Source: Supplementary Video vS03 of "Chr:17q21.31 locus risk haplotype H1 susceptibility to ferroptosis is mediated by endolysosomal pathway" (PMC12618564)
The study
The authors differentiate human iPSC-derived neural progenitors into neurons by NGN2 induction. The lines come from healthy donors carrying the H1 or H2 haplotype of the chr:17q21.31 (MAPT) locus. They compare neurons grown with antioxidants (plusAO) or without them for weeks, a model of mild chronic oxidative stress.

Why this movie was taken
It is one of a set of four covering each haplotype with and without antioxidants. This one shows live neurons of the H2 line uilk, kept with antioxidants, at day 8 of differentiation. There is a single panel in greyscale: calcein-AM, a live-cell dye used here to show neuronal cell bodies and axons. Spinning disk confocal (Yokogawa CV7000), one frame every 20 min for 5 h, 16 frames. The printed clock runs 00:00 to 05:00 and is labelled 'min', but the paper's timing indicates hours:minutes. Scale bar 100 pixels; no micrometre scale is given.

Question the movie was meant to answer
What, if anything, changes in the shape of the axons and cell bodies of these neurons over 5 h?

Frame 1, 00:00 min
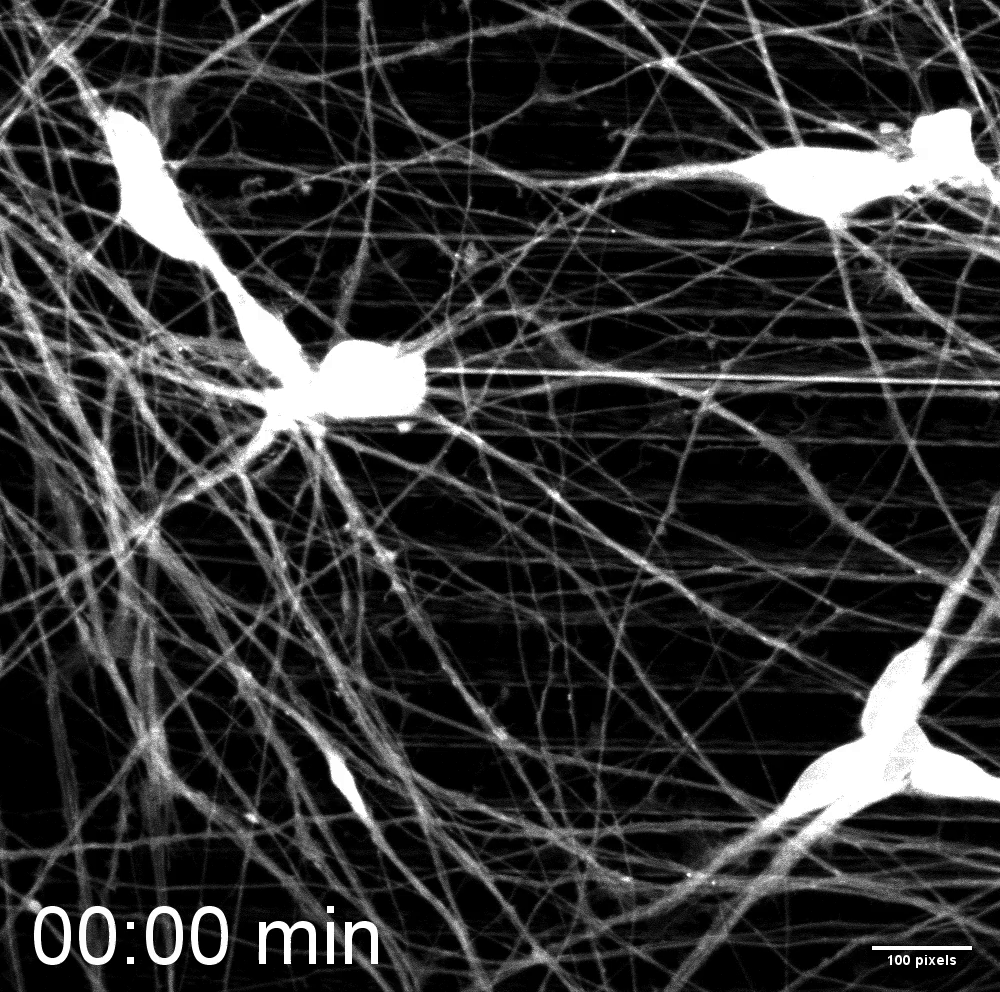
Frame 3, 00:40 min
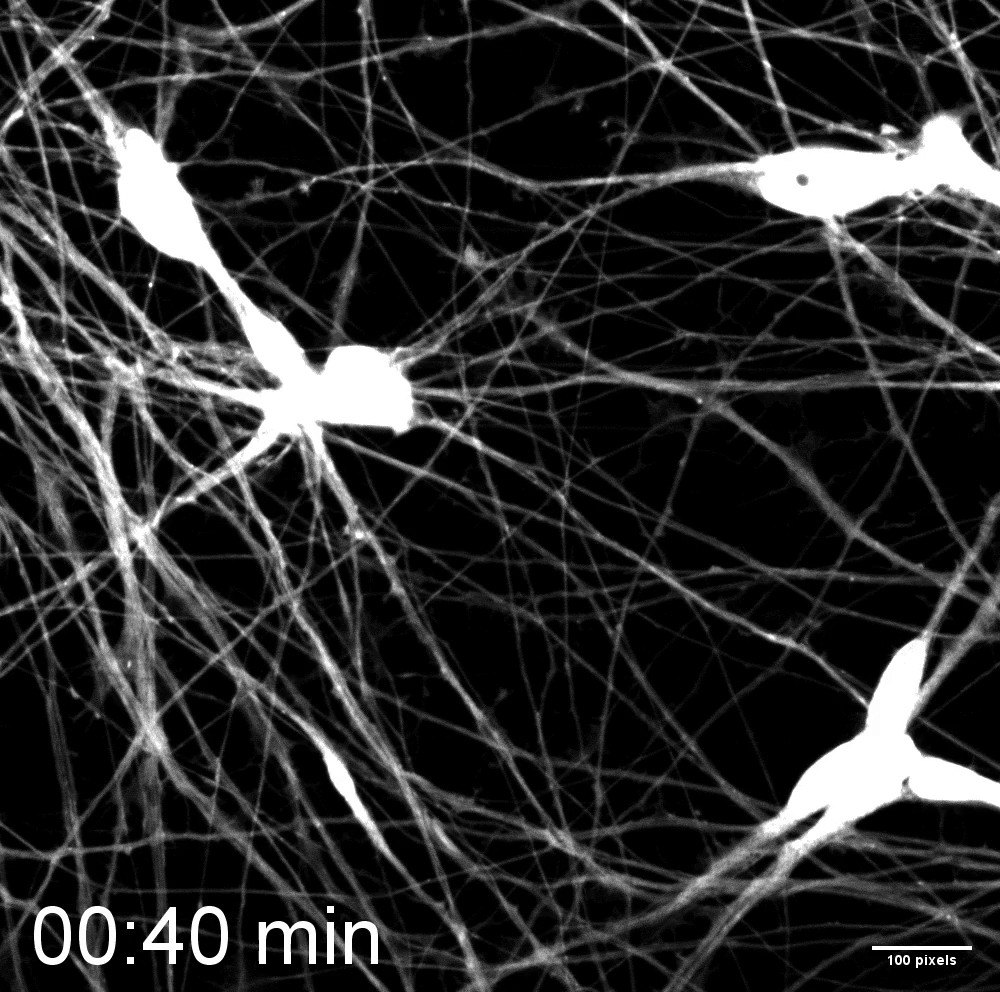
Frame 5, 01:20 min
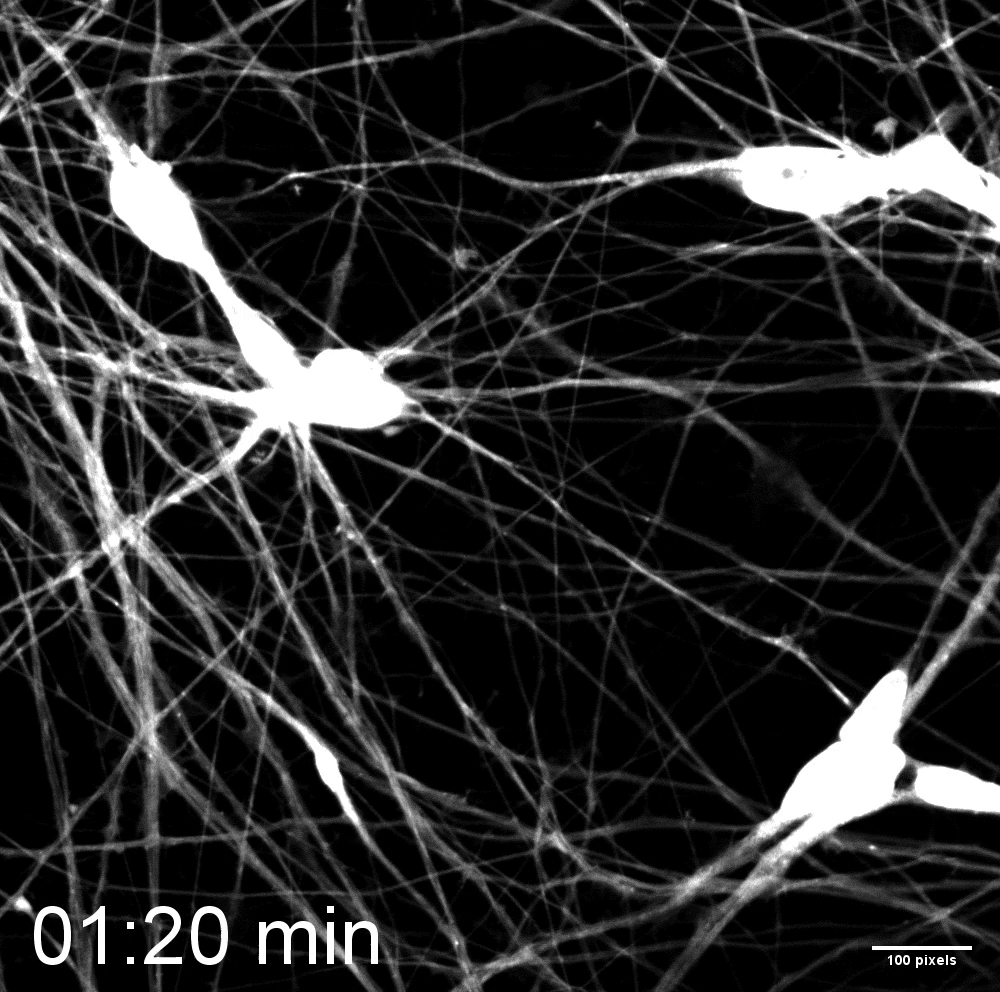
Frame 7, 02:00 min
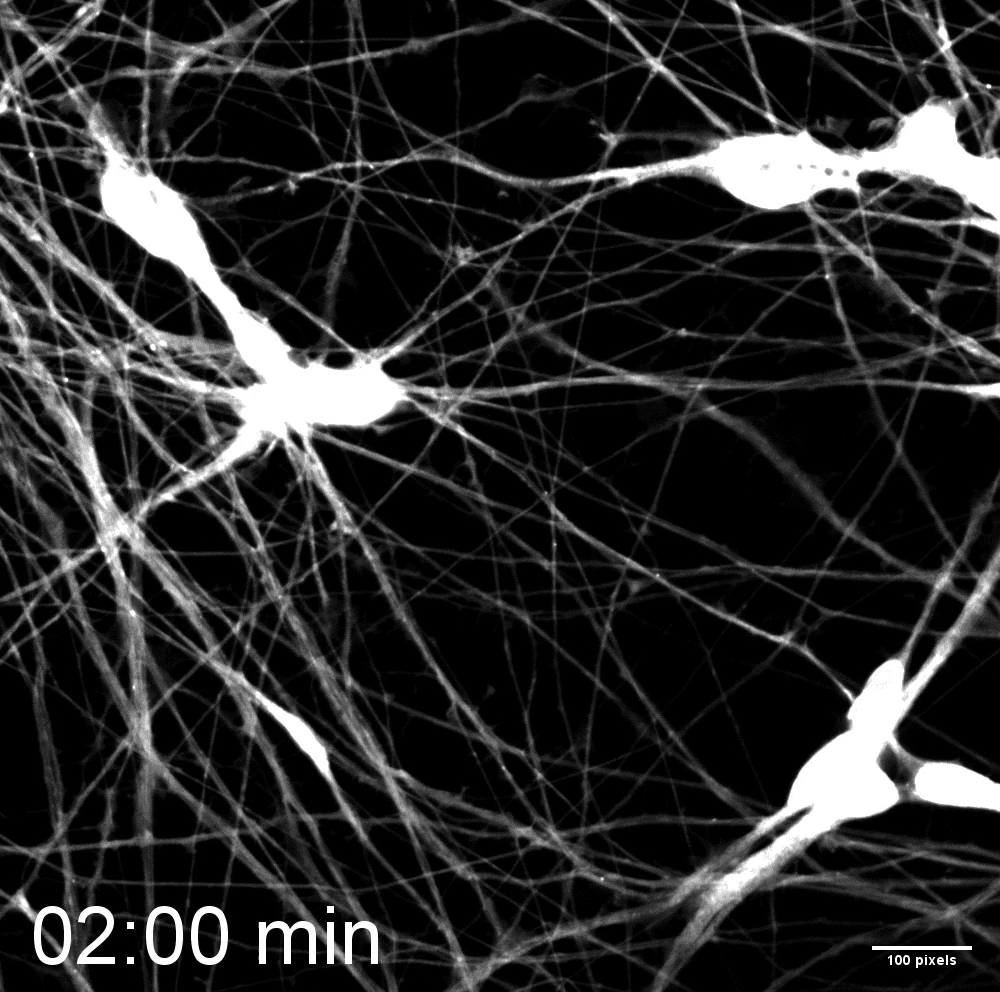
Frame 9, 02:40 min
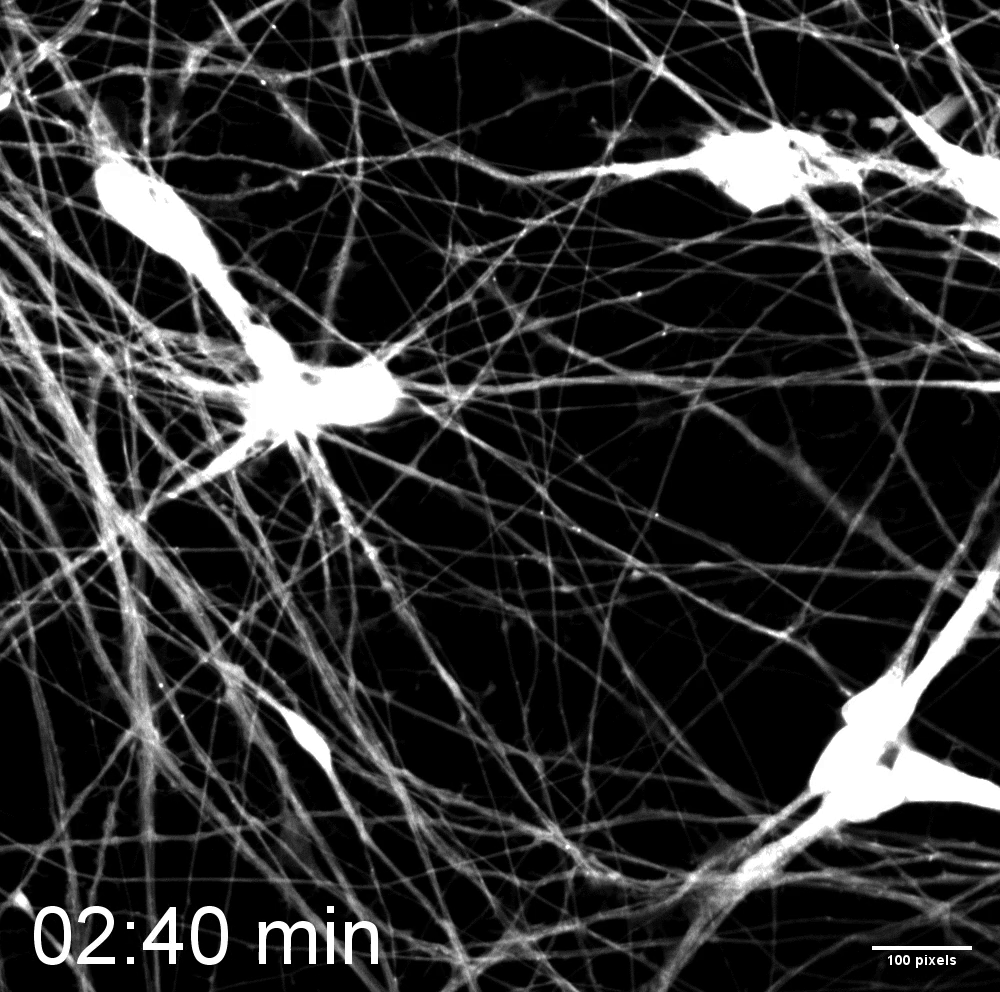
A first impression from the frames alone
The spindle swelling advances along one neurite in stop-and-go steps while keeping a compact, tapered body. Seen: the body barely moves until 01:20, advances mainly between 01:40 and 02:00, pauses until about 03:00, then creeps on, with a net shift of slightly more than one scale bar. Its neurite stays continuous ahead and behind. Established: migrating neurons can move in saltatory steps, and growth cone-like waves can also travel along neurites. Inference: it may be a very small migrating cell or a slow cytoplasmic bulge. A fixed degenerative swelling would not be expected to travel. This matters because swellings are a likely readout of axon damage in this model, and a mobile one could be miscounted as a lesion.

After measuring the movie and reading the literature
A bulge creeps along a healthy neurite
In one healthy, antioxidant-fed culture a single spindle-shaped bulge slid along a nerve fibre in two bursts with a pause between them; what it is was not tested, and the paper already mentions bulges of this kind in passing.

Axonal swellings are this paper's sign of damage, so it matters whether a swelling in a healthy culture stays put. One of them does not; what it is could not be tested, because calcein is the only marker. In the antioxidant-fed H2 culture a single spindle on a lower-left neurite travels up and to the left throughout the movie. Stage drift of up to 15 px was removed by registration to under 1 px. Along the straightened neurite the bulge then moves 115 px, just over one scale bar, while a fixed stretch behind it moves no more than 2 px and a busy crossing ahead no more than 6 px. It is one continuous object in 16 of 16 frames.

The pace is uneven. It drifts at first, jumps 23 px between 01:40 and 02:00, stands still until 03:00, then moves 63 px in 80 min. The first reader was right about the jump and the pause, wrong that it barely moves before 01:20 and only creeps afterwards. One pause in one object, sampled every 20 min, describes a trace and not a mechanism.

Its saturated width of about 20 px compares with 58-97 px for cell bodies in the field, and nuclei in Fig. 4 fill most of the cell body, so a migrating cell is unlikely, by inference. Actin waves run at 2-3 um/min, about ten times faster or more on an assumed pixel size. Two readings remain: a bolus of cytoplasm sliding within a neurite (about 50%), or the bulb of one retracting axon lying along another (about 30%). Against the bolus, the process behind dims unevenly from about 2 times to about 1.2 times neighbouring neurites and shows a beaded end for three frames; against retraction, a neurite persists and the body does not grow.

Among three sister movies, one (H2 without antioxidants) has a similar spindle that shuttles over about 60 px beside a static crossing. One (H1 with antioxidants) has a swelling that sweeps down a neurite and leaves the fibre behind almost dark, a retraction. In stressed H1 the fibres move and break, so the test is not clean. The automatic tracker missed the visible retraction, so no frequency can be given, and no claim is made about haplotype or treatment.

The paper already states that cultures other than stressed H1 show 'some transient swellings due to big cargo transport movements'. It shows no track and no test of cargo. The caution about miscounting is fair, but the authors make nearly the same distinction. This is a corrected, modest finding.

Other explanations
(1) Retraction bulb of one axon in a small fascicle, about 30%. For: the trailing process dims, unevenly, and has a beaded end at frames 10-12. vS01 holds a clear example (1 event): a swelling forms, travels about 200 px in frames 5-10 and rounds up, and the fibre behind drops from 1.1-1.5 to about 0.2 of reference. Against: a neurite remains behind here (though it could be a companion axon), and the body does not grow. Deciding test, single-axon labelling, cannot be run.
(2) Growth cone advancing along a companion axon, about 10%. For: compact, pauses, bundle ahead. Against: no filopodia resolved; the trailing process starts bright and then thins.
(3) Growth-cone-like actin wave, about 4%. Published speed 2-3 um/min. At an assumed 0.2 um/px (inferred from soma size) the bulge averages about 0.08 um/min, peak about 0.23, roughly ten times slower or more. No actin reporter.
(4) Very small migrating cell, about 4%: too narrow for a nucleus (inferred). No nuclear dye.
(5) Drift, neurite displacement or different objects, about 2%: excluded by registration, fixed segments and continuity.
The paper's 'big cargo transport' overlaps the main reading and is equally untested. An object lasting 5 h at this speed is an awkward fit to motor-driven organelle transport (established knowledge plus inference).

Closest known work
Nearest opened: PMC12618564 (source): same movies, names such swellings as cargo movement. Left as new: only the track (115 px, one pause) and the vS04 reversals.
PMC5741660 (opened): growth-cone-like actin waves travel along rat hippocampal neurites at 2-3 um/min. Same: a travelling bulge on a living neurite. Differs: much faster, flared, actin-rich, 1-2 days in vitro.
PMC7563147 (opened): review linking myosin-II contractility to transport efficiency and, when lost, focal axonal swellings. Differs: no travelling spindle in the passages read.
PMC6131297 (opened): review; axon calibre varies in space and time with organelle distribution and activity. Differs: no slow moving spindle in the passages read.
PMC4353455 (opened): growth cone shape oscillates with about a 30-min period; bears only on the growth-cone rival.
PMC7105375 and PMC8534012 (not opened; abstracts only): actomyosin control of axon diameter; automated segmentation of swellings.
The source's ref 97 was not found by search, so its cargo claim was not checked.

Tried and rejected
Rejected: drift or neurite displacement as the cause; swap of objects.
Failed or limited measurements: global blob tracking fuses with the bundle after frame 12. The automatic tracker found 20, 7, 51 and 15 tracks of 8 or more frames in vS03, vS01, vS02 and vS04; it missed the plainly visible vS01 bulb (all 7 tracks there had net 12.4 px or less), so it fails its positive control and its counts cannot say how rare mobile bulges are. The first vS04 kymograph peak locked on a static crossing; the replacement mask picked another object in frames 1-2, and a separate peak trace for vS04 was noisy (steps up to 43 px). vS02 beads gave nets of 33-60 px, but crops show fibres beading and moving, so they are not counted. Flank intensity ahead of the body is uninterpretable.
Not run: stop-go against random walk; a hand count of all moving and stationary spindles per movie; vS09-vS14 (24 h, 60 min sampling). Ten literature searches found no closer match.

